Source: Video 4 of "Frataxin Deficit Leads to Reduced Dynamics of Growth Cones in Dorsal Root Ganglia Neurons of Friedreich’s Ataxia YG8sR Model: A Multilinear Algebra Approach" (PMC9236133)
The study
The authors culture adult dorsal root ganglion (sensory) neurons from YG8sR mice, which lack mouse frataxin and carry a human FXN transgene with about 250–300 GAA repeats, so frataxin is low, and from Y47R control mice (9 repeats). They measure growth cone shape, movement and turning by manual tracking and computational analysis.

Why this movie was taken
It shows a living growth cone, the motile tip of a growing axon or neurite, from the first YG8sR mouse, 2 months old; companion movies show other YG8sR and Y47R mice. Neurons grew 12–14 h on poly-ornithine and laminin with NGF and GDNF. Single-panel phase contrast, 40× dry objective, no fluorescent marker. The methods give one image every 30 s for 1 h, which fits the 120 frames. No clock or scale bar is visible in the supplied frames; the pixel size is not given. Movies were rotated for tracking; whether this file was is unclear.

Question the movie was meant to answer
How do the position, direction and shape of a growth cone from a frataxin-deficient neuron change over an hour?

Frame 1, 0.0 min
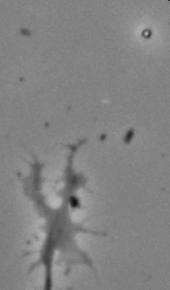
This sensory neuron's growth cone is spread and forked, apparently exploring two forward paths at once. The neurite shaft widens into a broad body that splits into two arms, each ending in a small tuft of fine processes. Filopodia also project sideways, the longest near the base of the fork, and a thin veil of lamellipodium spans the rear flank. Phase contrast shows thickness rather than molecules, so the darker shaft and core probably hold the microtubules and organelles, while the paler margins are thin, probably actin-rich cytoplasm.

In growth cones generally, actin polymerises at the leading edge and flows rearward under myosin pull. Integrins gripping laminin couple that flow to the substrate, allowing the edge to advance, and microtubules then invade and consolidate the favoured side. NGF and GDNF support this growth.

Frataxin supports iron–sulphur cluster assembly in mitochondria, so its shortage could limit ATP or increase oxidative stress, and both could disturb the cytoskeleton. The hour of filming tests how this low-frataxin cone moves, turns and reshapes. At this moment it has a well-developed, attached periphery and is not collapsed. One frame cannot tell whether either arm is advancing, or whether the fork will become a branch or resolve into one path.

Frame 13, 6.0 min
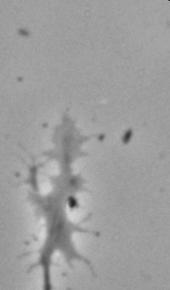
The growth cone is now favouring one arm of its fork. Within a minute the tuft on the leading arm opens into a thin fan, probably a burst of Arp2/3-type branched actin assembly. The fan then pushes forward and sprouts filopodia, one reaching toward a nearby particle. Its narrow neck widens by 3–4 min, and by 6 min a darker axial core runs into the fan. This order, veil first and core later, fits actin protrusion followed by microtubules and organelles filling the space, though neither is labelled.

The other arm loses its side veil and thins to a stalk that does not advance. Its tip still carries filopodia, so it is stalled rather than fully withdrawn. Meanwhile cytoplasm fills the base of the fork, and the rear veil narrows to a tapering process, perhaps through actomyosin contraction.

Low frataxin therefore does not prevent rapid protrusion here, but without a control this says nothing about whether the behaviour is normal.

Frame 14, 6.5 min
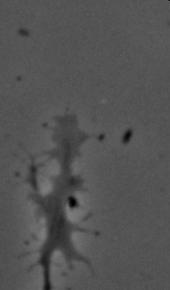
The leading arm is broadening its front rather than extending further. In 30 s the pointed tip of its fan becomes a blunt, nearly square edge, as thin lamellipodium fills both shoulders while the foremost point stays about level. This suggests that actin assembly has spread sideways along the margin, filling the space beside the earlier projection. Whether the broader edge will grip the laminin and carry the cone forward cannot be judged yet.

The side filopodium reaching the nearby particle persists, now on a broader, triangular base, consistent with veil advancing along its actin bundle. Fine processes from the fan and the stalled arm now almost meet across the gap, but contact is uncertain. The stalled arm has not advanced, and the shaft and body hold their shape, so remodelling is concentrated at the favoured tip. The whole field dims, background included, so the darker cell body is not evidence of thickening.

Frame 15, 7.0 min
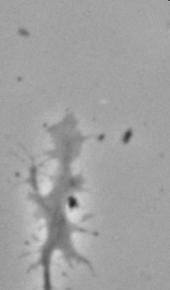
The leading arm is reshaping its margin rather than advancing steadily. Within 30 s the square front becomes angular: the shoulder on the stalled arm's side recedes into a slope, while a pointed corner pushes out sideways just below it, toward a small particle. The foremost point gains little, if anything. Protrusion and withdrawal therefore sit side by side on one edge, probably because actin assembly outpaces retrograde flow at the corner but falls behind it at the shoulder. Weak grip on laminin there could also let the veil slip back.

The broad front noted at 6.5 min was thus at least partly transient, so that spread had not yet become stable advance. The filopodium on the opposite flank still reaches its particle, though no pull or turn toward it is visible.

The stalled arm, shaft and rear process barely change. Field brightness has recovered without the body changing shape, which supports reading its earlier darkening as an imaging effect.

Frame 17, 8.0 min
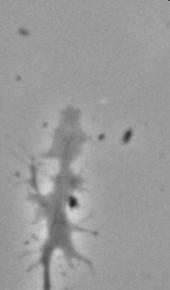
The leading arm is moving forward again, having dropped the sideways probe it made at 7 min. The pointed corner near the small particle pulls back by 7.5 min, leaving the particle in place, and is gone by 8 min. Over the same first 30 s, a narrow, filopodia-edged knob pushes beyond the old tip. It then widens into a blunt lobe with little further gain, so extension comes first and filling follows. Actin assembly has probably become concentrated at the tip, with veil then spreading between the filopodia there, while the corner lost to retrograde flow or weak adhesion.

The filopodium on the opposite flank shortens to a wedge and no longer reaches its particle, which does not move. That argues against firm traction on it or a turn toward it. Veil also builds a sharper spur at the fan's rear, facing the stalled arm, which does not advance. The central body and shaft stay put, so this is a modest gain by the margin, not yet transport of the whole cone.

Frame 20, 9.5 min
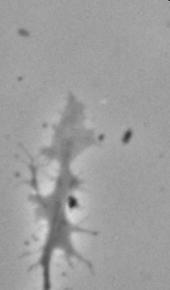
The leading arm is gaining ground at its tip while spreading a second front from the flank facing away from the stalled arm. The tip gains a little in every half-minute: just under half of the advance comes by 8.5 min, as a blunt veil, and the rest by 9.5 min, as the tip narrows to a point. Actin assembly has probably become focused at that point, while on the stalled arm's side the receding shoulder suggests that assembly there has fallen behind retrograde flow.

On the opposite flank, a thin filopodium regrows toward the particle, then broadens into a squared veil by 9 min and a wide triangle almost at the particle by 9.5 min. Branched actin probably filled in around the filopodial bundle. The shortening at 8 min was therefore only a pause in that probe, although the unmoved particle still gives no sign of pulling.

The rear spur blunts, then re-extends. The darker core does not clearly advance into either new area, so neither looks consolidated, and a turn remains unproven. The stalled arm keeps its filopodia without advancing.

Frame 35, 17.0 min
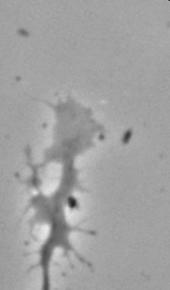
The leading arm has merged its two competing fronts into one broad fan, gaining area rather than distance. By 11 min the tip and the flank lobe bracket a bare notch. A straight filopodium then spans the outer side by 12 min, and thin veil fills the notch behind it by 14.5 min, leaving a corner at the particle. Filopodial actin bundles probably acted as ribs for branched actin to fill between. The foremost edge ends no further forward than at 9.5 min, so protrusion and retrograde flow roughly balance there. The fan meets the particle without displacing it, and a long filopodium now probes the opposite side, so no turn is settled.

The neck loses its side spur and becomes smoother and darker by 16–17 min, with a darker core at the fan's base. This suggests early consolidation, perhaps by microtubules and organelles. Meanwhile, veil regrows from the body below the stalled arm. That arm's stalk looks pinched near its base, but its filopodia still move, so it has not been withdrawn.

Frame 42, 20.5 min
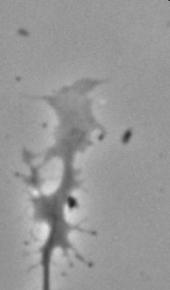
The leading arm is extending again, then swinging its newest protrusion away from the stalled arm. Between 18 and 19.5 min, thin veil fills the front and pushes it forward as a blunt lobe. Forward gain then slows, and by 20.5 min one corner has drawn out into a long sideways point while the opposite shoulder flattens into a slope. Actin assembly has probably shifted to that corner. Earlier corners collapsed within minutes, so this is not yet a turn.

Meanwhile the flank lobe gives up the area it filled by 17 min. Its edge becomes concave between the front and a slender process still at the unmoved particle, as expected if contraction draws in a margin held at a few adhesive points.

The darker core, with faint streaks, reaches further into the fan from 19 min, strengthening the case for consolidation behind the front, although microtubules are unlabelled. The stalled arm's tip spreads into a small paddle that persists, so it can still protrude, but it gains little ground.

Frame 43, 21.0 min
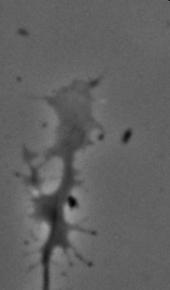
The leading arm is already withdrawing the sideways point it drew out by 20.5 min, so that swing was another short-lived probe rather than the start of a turn. Within 30 s the broad, tapering corner shrinks to a short, stout spike with a fine process at its end, now angled more forward. The spike is darker than the adjacent fan, beyond the dimming of the whole field, so it is probably thicker. The veil may have folded or bunched around a filopodial actin bundle as its edge lost grip and retrograde flow drew it back.

Beside the spike, the sloping shoulder fills into a low, rounded front, so protrusion continues there while the corner retracts. The foremost edge of the veil gains essentially nothing, which again suggests redistributed actin assembly rather than advance. The slender flank process stays at its unmoved particle, and the stalled arm, central body and shaft barely change.

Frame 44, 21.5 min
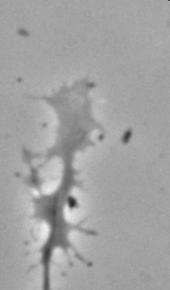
The leading arm has nearly finished withdrawing its sideways spike, while the adjacent margin pushes slightly forward. In 30 s the spike shortens to a small, dark knob on the fan's corner and its fine end process disappears. The knob stays darker than the surrounding veil although the whole field has brightened, supporting the idea that it is locally thick, probably bunched membrane and actin drawn back by retrograde flow.

Just beside it, the low rounded front becomes a serrated peak with short projections, so actin assembly probably continues within a few micrometres of the collapsing corner. The gain is small, and neither consolidation nor a turn is evident.

The slender flank process still reaches its unmoved particle, and the long filopodium on the opposite side persists, so these contacts outlast the corner. The stalled arm, central body and shaft hold their shape; their paler appearance follows the field's brightness rather than thinning.

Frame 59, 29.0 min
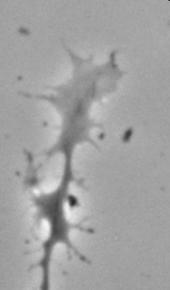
The leading arm makes its clearest advance in some time, and its interior begins to follow. Almost all the gain by the veil comes between 23 and 25 min: the corner with the collapsing knob refills, then extends forward and away from the stalled arm as a broad lobe. Actin assembly probably outran retrograde flow there.

The veil edge then stalls and hollows between two points, leaving a long filopodium on one side and a dark, probably thick, spike on the other. By 29 min, fresh veil fills the outer flank behind that spike.

Dark streaks in the fan align by 28 min into an oblique core pointing toward the lobe, and remain at 29 min. Microtubules and organelles are probably entering, so this swing looks better supported than the earlier probes, though it is still a modest bend.

Behind it the neck slims and the flank lobe shrinks to fine processes beside its unmoved particle, consistent with contraction. The stalled arm remodels its tip but gains no ground.

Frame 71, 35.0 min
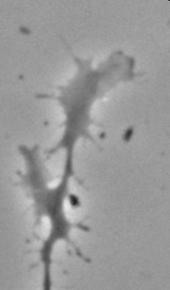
The stalled arm has come back to life, so the growth cone again has two active paths. From 30 to 32 min, thin veil spreads around its spindly tip into a rounded pad while its base still looks pinched. Between 32 and 33 min the pinch fills quickly, joining pad and body, and by 35 min the arm has narrowed into a broad process with a darker axis. This order suggests renewed branched actin assembly, then cytoplasm, and probably microtubules and organelles, entering from the body. The arm's end gains little ground, so it is being rebuilt more than extended. The earlier stall was therefore reversible, and a lasting branch is possible.

The leading arm keeps its bend. By 30 min veil has filled around its dark spike, making a blunt lobe that shifts slightly further from the revived arm; afterward its edge mostly fluctuates. The dark core persists up to the lobe's base, but the lobe stays paler, so consolidation lags. The long filopodium facing the revived arm's side shortens.

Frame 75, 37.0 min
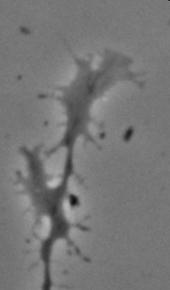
The leading arm is rebuilding the edge of its bent lobe while its interior continues to follow. At 35 min a dark rim marks the outer corner. It gathers into a compact knob slightly farther back by 35.5 min and is gone by 36 min, leaving a ragged margin. This was probably a membrane ruffle, thick and poorly attached, folding and being carried back by retrograde flow. New veil then smooths the edge by 36.5 min and flares into a broad, angular fan by 37 min, so actin assembly has recovered, although the net forward gain is small.

Dark streaks now run obliquely from the central core into the lobe's base. Microtubules and organelles, though unlabelled, are probably moving toward the bend, strengthening the case that it is being consolidated. Two filopodia probe from its outer flank.

The revived arm keeps its broad base and dark axis, with a forked tip that does not advance. It is being maintained rather than extended, so a lasting branch remains open.

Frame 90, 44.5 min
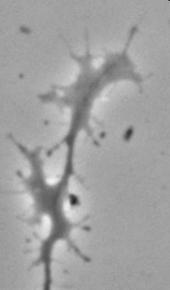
The leading arm is strengthening its bend while it reshapes the veil around it. After a brief forward push at 38 min, the broad front narrows to a corner and the veil fills out along the lobe's outer flank. The area hardly changes and the foremost veil ends no further forward than at 37 min, so protrusion has probably been redistributed, with actin assembly and retrograde flow roughly in balance. The outer corner meanwhile sends out a filopodium that lengthens from 41 to 44.5 min and carries a dark swelling from about 42.5 min, perhaps membrane or cytoplasm gathered along the actin bundle.

The scattered streaks join into a thin, nearly continuous dark line from the neck to the lobe's base by 37.5 min, and by 41 min a broader core reaches into the lobe itself. It is still there at 44.5 min, though fainter where it enters the lobe. Unlabelled microtubules and organelles have probably followed the bend, making it the best-supported change of direction so far. The arm still explores elsewhere: veil thickens around side filopodia facing the revived arm's side.

The revived arm sends a long process away from the leading arm from about 41 min, but its distal stalk narrows. It is probing again without clearly maturing into a branch.

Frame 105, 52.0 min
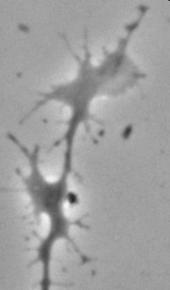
The growth cone keeps exploring along its bend but has not committed to it. The outer-corner filopodium lengthens until about 48 min and then stops. Its tip hooks by 48.5 min, its shaft thickens into a beaded process, and the end begins to darken into a knob by 51.5–52 min. Membrane and cytoplasm have probably gathered along its actin bundle, mostly after extension ended. Between 51 and 52 min, thin veil quickly fills the concave inner flank of the bend, probably a burst of branched actin following small ruffles there.

On the opposite side, scattered filopodia merge by 48 min into a smooth triangular process that persists, with a long filopodium trailing from it. Meanwhile the core breaks up from about 48.5 min, leaving a dark patch in the lobe and a paler mid-fan, so the bend was less consolidated than I suggested.

The revived arm's stalk shrinks toward the body, leaving two spindly prongs, while the body darkens. Cytoplasm has probably drained back, making a lasting branch less likely. Behind it, the rear process sends out a sideways tip by 46 min, opens a tiny fan at 47.5–48 min, then pulls back to a knob, so even the rear can still protrude.

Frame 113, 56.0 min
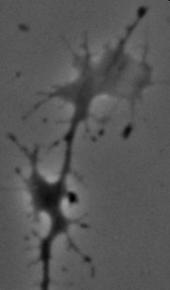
The leading arm opens a new sideways front on the inner flank of its bend, then loses momentum at that edge. The veil that began filling there by 52 min squares off within 30 s and pushes well outward by 53.5 min, probably through sustained branched actin assembly. A dark rim appears at 54 min and lengthens into a ridge along the margin by 54.5 min: most likely a ruffle, where poorly attached membrane lifts and thickens. By 55.5 min the ridge is gone and the edge is ragged and slightly drawn back, with filopodia extending from its corners, one toward the oval particle. Much of the new area survives, so this is a stalled advance rather than a collapse.

The fan's dark patch spreads into oblique streaks aligned with the beaded process, not with the new lobe, so any microtubule or organelle entry still favours the older direction. That process does not advance, but its terminal knob grows larger and darker while smaller beads remain along its shaft. The central body also thickens, its contrast rising by about a fifth even with field brightness taken into account, while the revived arm keeps its spindly prongs. Material is probably still collecting there. The rear process shows a fine tip beyond its knob.

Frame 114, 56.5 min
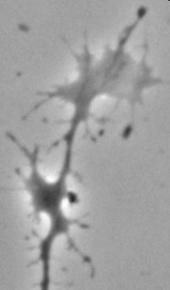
The inner-flank front is narrowing from a blunt edge to a point rather than recovering its advance. In 30 s the thick, ragged margin left by the ruffle draws in above and below, while veil and probably bundled actin gather into a short triangular spike along the line of a fine filopodium already visible at 56 min. Actin assembly is probably persisting around that filopodium while retrograde flow wins on either side. The spike gives a small local sideways gain, but earlier corners like this were short-lived, so it does not yet show a turn. A fine process still runs toward the oval particle, which has not moved.

The older beaded process keeps its terminal knob in place, although its proximal part looks slightly wider and uneven, perhaps from membrane or cytoplasm shifting along it. Oblique streaks still point toward this process rather than the spike. The central body and shaft look paler only because the whole field brightened; they keep their shape, as does the revived arm.

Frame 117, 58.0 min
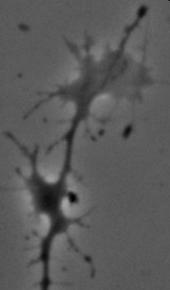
The leading arm is giving up its inner-flank spike, as its short-lived predecessors suggested it might. The triangular point recedes from 57 min, leaving a blunt, thin margin by 58 min with a fine filopodium still trailing outward. Retrograde flow has probably drawn in the veil while the actin bundle stayed extended or attached. The oval particle has not moved, so there is still no sign of pulling on it.

Protrusion continues elsewhere. On the front facing the revived arm's side, a faint filopodium thickens into a tapered process, probably as veil fills in around its actin bundle. The beaded process slims near its base while a swelling appears to shift outward, suggesting that membrane or cytoplasm is moving along it; its terminal knob gains little.

Near the shaft, a short side process loses its end swelling and becomes a small fork on a broader base. The revived arm hardly changes, and the body's darkening follows the dimmed field. Exploration thus remains distributed, with no turn settled.

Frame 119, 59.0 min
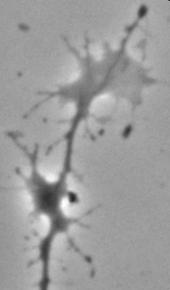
The leading arm is rebuilding the inner-flank spike it seemed to abandon. Thick material collects at the blunt margin by 58.5 min and draws out into a short point by 59 min, along the fine filopodium that had stayed extended. The withdrawal I described at 58 min was therefore only a pause: the surviving actin bundle probably served as a track for renewed protrusion. From the same flank, a long filopodium gains a small veil partway along its length.

The front facing the revived arm's side does the opposite, as its recently thickened processes slim to threads, probably losing veil to retrograde flow. Within the fan, the oblique streaks now form one continuous line from the neck into the beaded process, whose knob does not advance. Unlabelled microtubules or bundled actin may lie there, still favouring the older direction.

The revived arm's longer prong opens a tiny fan at its tip, and a filopodium beside the rear body lengthens. As filming ends, the cone is active throughout, but with no settled turn.

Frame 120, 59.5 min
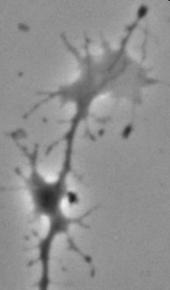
The revived arm is still protruding at its longer prong as filming ends: the tiny fan at its tip fills out into a rounded, dark-rimmed paddle, probably through a local burst of branched actin, with the rim thickened like a small ruffle. The prong itself gains no clear length, so this is probing rather than branch growth.

In the leading arm, the line from neck to beaded process separates into two offset streaks, one from the process and one from the neck that bends toward the inner flank. The continuity I described at 59 min was therefore brief; bundled actin or microtubules may have shifted or buckled, though neither is labelled. The inner-flank spike persists, while the nearby long filopodium loses its small veil and becomes a thin thread. Another filopodium lengthens at the front.

The terminal knob and central body hold still. Over the hour this low-frataxin cone remodelled vigorously and bent, without settling on a path; comparison with controls must decide whether that is abnormal.

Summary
This sensory growth cone probably moves by branched actin assembly pushing thin veil forward against retrograde flow, with filopodia as scaffolds and microtubules and organelles consolidating some of the new space. Nothing is labelled, so these roles are inferred. It begins forked (0 min), favours one arm by 6 min, and spreads and extends that arm through 9.5 min. The fan widens around 17 min, then a lobe pushes forward and away from the other arm at 23–25 min. By 29 min dark streaks follow that bend, and the neck behind slims toward a shaft. The other arm is rebuilt at 32–35 min but shrinks to spindly prongs by 52 min. Later, the leading fan gains little ground. A filopodium extends from 41 to 48 min and then becomes a beaded process with a terminal knob, an inner-flank lobe advances and stalls (52–56 min), and spikes form and recede until 59.5 min. The original body stays where it was and thickens.

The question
The movie answers this partly. Position: the favoured arm's fan moves well ahead by 29 min (compare 0, 9.5 and 29 min), then its front largely stalls apart from the beaded process, which reaches its full length by about 48 min and gains nothing more. Direction: the fan first goes forward, then bends away from the other arm from 23–29 min. That bend survives, but competing fronts at 52–59.5 min leave it unsettled. Shape: a fork becomes a broad fan, then an irregular, filopodia-rich cone. Distances cannot be given without a scale. Companion Y47R cones also fork and lose arms, and one lets a compact swelling form where its first cone stood, so these behaviours alone do not mark low frataxin. In the related YG8R mouse, fixed neurons had fewer, smaller growth cones and more filamentous actin relative to monomer [PMC7090085]; one living cone cannot test that.

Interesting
First, the beaded process stops extending at about 48 min, before its end darkens into a knob from about 52 min. So the knob follows the arrest rather than preceding it. It could hold stalled membrane or organelles, or be an early retraction bulb. Spheroids with dysfunctional mitochondria form along axons of old YG8R neurons [PMC5583981], but nothing here shows that this knob is one. I am confident of the knob and the order, unsure of its content. Test: label mitochondria, membrane, actin and tubulin, and count knobs in YG8sR and Y47R cones.

Second, the original body trades material with the other arm, as far as contrast shows. Measured against a fixed particle, the body darkens up to 30 min, pales by about 15% as the arm refills by 36 min, then darkens steadily to 59.5 min as the arm shrinks. Cytoplasm probably moves between them. Fairly sure of the contrast, less of its cause. Similar dark bodies appear behind the first Y47R cone and the other two YG8sR cones, so this is probably ordinary maturation into axon. Test: a volume dye with organelle tracking, filmed for longer.

Third, a dark core reaches into the bend by 41 min, breaks up from 48.5 min, and briefly realigns at 58–59 min. Microtubule consolidation may be intermittent, or the core may only be shifting in thickness. Low to moderate confidence. Test: EB3 or live tubulin imaging with an actin reporter in both genotypes, then frataxin restoration.

